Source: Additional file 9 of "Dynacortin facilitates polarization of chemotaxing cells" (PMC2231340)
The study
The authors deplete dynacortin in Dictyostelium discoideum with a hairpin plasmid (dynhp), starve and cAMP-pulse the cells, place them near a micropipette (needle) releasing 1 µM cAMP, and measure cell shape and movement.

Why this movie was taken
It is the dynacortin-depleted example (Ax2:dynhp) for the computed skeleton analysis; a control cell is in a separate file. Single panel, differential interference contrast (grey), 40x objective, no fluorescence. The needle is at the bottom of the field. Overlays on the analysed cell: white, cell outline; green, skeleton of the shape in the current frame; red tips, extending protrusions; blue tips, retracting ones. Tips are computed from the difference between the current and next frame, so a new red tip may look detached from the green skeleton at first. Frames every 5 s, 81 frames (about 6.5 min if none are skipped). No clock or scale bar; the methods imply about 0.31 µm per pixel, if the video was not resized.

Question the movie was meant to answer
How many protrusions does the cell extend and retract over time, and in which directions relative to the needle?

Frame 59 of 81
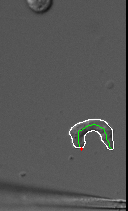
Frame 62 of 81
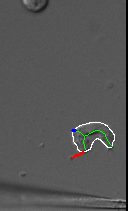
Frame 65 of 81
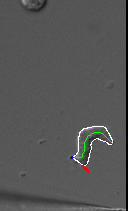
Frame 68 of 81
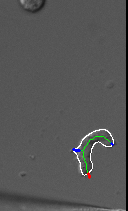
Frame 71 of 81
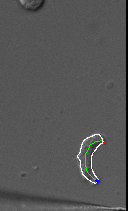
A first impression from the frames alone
A second particle disappears after contact with a flank process, leaving a small bump at nearly the same place. Seen: the second particle is stationary from frame 1 to about frame 62. The flank corner reaches it at frame 65, a short process is present at 67-68, and the particle is no longer visible at its place by about 69-71. A small outline bump then remains on that flank, close to the same substrate position, at about frames 69-76. A third stationary particle, never touched by the cell, remains to frame 81. So both touched particles are lost and the untouched one is kept. Inference: the flank process could be a phagocytic or adhesive structure that captured the particle, which would explain a sideways protrusion not aimed at the needle and why it jumped rearward at frame 68. The bump could be a cup, an engulfed particle or a residual adhesion. Part of its fixed position is trivial, because the cell gains little ground at 71-76.

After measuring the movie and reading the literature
Side process pulls a stuck speck loose
In one event in one cell, a speck that had sat still for more than five minutes moved about two micrometres with the tip of a side process and was gone from view five seconds later; these amoebae are known to pick up particles, and whether this speck was swallowed, stuck on or lost to the fluid cannot be told.

What cannot be settled comes first. The movie has no marker for membrane or actin, and no clean copy of this cell was found. Sticking, swallowing and loss to the fluid therefore cannot be told apart.

The event itself is real, as one event in one cell. Speck B keeps its contrast in frames 1-61 and is still at the same pixel at 66. At 68 a spot with its relief lies about 2 µm away at the end of a flank tip; a template of B matches it there at 0.87, after 0.97 at frame 60 and before 0.2-0.3 from 69. The match at 67 is weak (0.45), so the step between is not followed. The old site is empty to the end. Speck A is also lost after being crawled over: 2 of 2 touched specks, against 1 of 1 untouched speck kept in all 81 frames, which rules out focus or drift.

The process that seemed to jump rearward at 68 ends on the moved speck. Around 62-68, software tips point at it, and part of the outline at 65-66 crosses background, though real cell material also reaches it. The bump is one or two pixels, comes and goes, and lies 1.9 µm inside the old site: weak evidence for a cup or inclusion.

I hold unspecific pick-up of debris as most likely (0.7). Knocking loose is the main rival: one drifting speck was followed separately from before the loss, and none was found beside the cell at 69-72, but new specks at 74 could include B.

The other movies limit the claim. Over all readable, hand-picked contacts, 4 of 6 specks were lost or carried and 2 of 6 stayed; only 2 of 6 were seen moving with a cell. In S7 two spots vanish with no cell on them, perhaps through needle movement or compression. So contact has not been shown to make loss more likely, and no genotype difference can be claimed. In control S8 a speck appears at the cell's tail, as if left behind.

The paper does not report this; Figures 1-4 were opened and none shows it. The nearest paper opened already reports particles lying still until touched and carried off in 24 of 44 collisions, also in starved cells and cAMP gradients. Starved cells still phagocytose. What is left is a small new example, and a caution, inferred from one cell, that debris can add tips to a skeleton analysis. Whether it alters the published angles was not tested.

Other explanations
(1) Phagocytosis, a subset of the above (about 0.3 overall). For: loss within 10 s of displacement; starved cells still phagocytose. Against: no cup or inclusion resolved; bump is 1-2 px and blinks. Not testable here.
(2) Knocked loose and lost to the fluid or out of focus (about 0.25). For: specks float through at frames 1-20 and 36-81; new out-of-focus specks are seen at frame 74, one at (58,186), about 37 px (11.5 µm) from B's last place 30 s later, so it could be B. Against: at 68 B is against the tip; no speck found near the cell at 69-72; the one drifting speck then visible can be followed from 61, before the loss, as a separate object.
(3) Merely hidden by cell or overlay (about 0.05): the old site is clear background from 69 on.
(4) Focus, drift, splice or camera dirt (below 0.02): C is unchanged in all frames.
(5) The spot at 68 is DIC shading of the process, not B (about 0.1). Against: template 0.87 with B's relief. My control for this, dark pixels outside left-facing outlines, was uninformative: it fired in most frames because of concave cell edges.
(6) Process aimed at the particle: cannot tell.
(7) The bump is the engulfed particle: weakly supported.

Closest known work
PMC6364505 (opened): closest. Microparticles stay still until a Dictyostelium cell touches them; in 24 of 44 collisions (55%) the particle was attached and carried, otherwise it stayed. Also shown with starved cells and in cAMP gradients; binding unspecific, cargo sometimes lost. Same: still until contact, then moved, mixed outcome. Differs: beads of 4.5-20 µm or agar pieces, no dynacortin depletion. What is left as new: only that one dynacortin-depleted cell does this with small debris at a flank process, and that the skeleton outline is partly drawn to the debris.
PMC10056890 (opened): 6 h starvation modestly lowers net phagocytosis of yeast particles but not the share of cells that ingest. Same: uptake possible in starved cells. Differs: no chemotaxis.
PMC12849310 (not opened; abstract opening): particles on the surface of detached Dictyostelium cells do not move with cortical flow.
PMC5969738, PMC7416115, PMC3022777 (not opened): phagocytosis in Dictyostelium, other questions.

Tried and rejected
Raw twin of this cell in S4-S7: best match 0.32-0.42, none found, no known-positive match to prove the search works. Automated census of fixed spots: many false spots and camera dirt shared between files, so only hand-checked strips were used. Codec blocking from about frame 25 in S4-S7 makes small specks fade with no cell near, e.g. S5 (142,396) at about frame 26; no rate computed.
Measurements against my reading: S7 (369,328) and S7 (171,386) survive contact; S7 (174,275) is lost at about 122-130 with no cell on it, as the needle image passes; S7 (369,328) is itself lost at about 325 with no cell on it, at a frame where the picture goes flat, so perhaps codec. So untouched loss is 2 spots in S7 and may be no rarer than touched loss there; this meets part of the first reader's own refuter, though compression confounds it. Template match at frame 67 is only 0.45. The outside-edge dark-pixel control failed. S8: a speck absent in frames 1-7, before the cell arrives, is visible from about 30 to 131, as if left behind or settled.

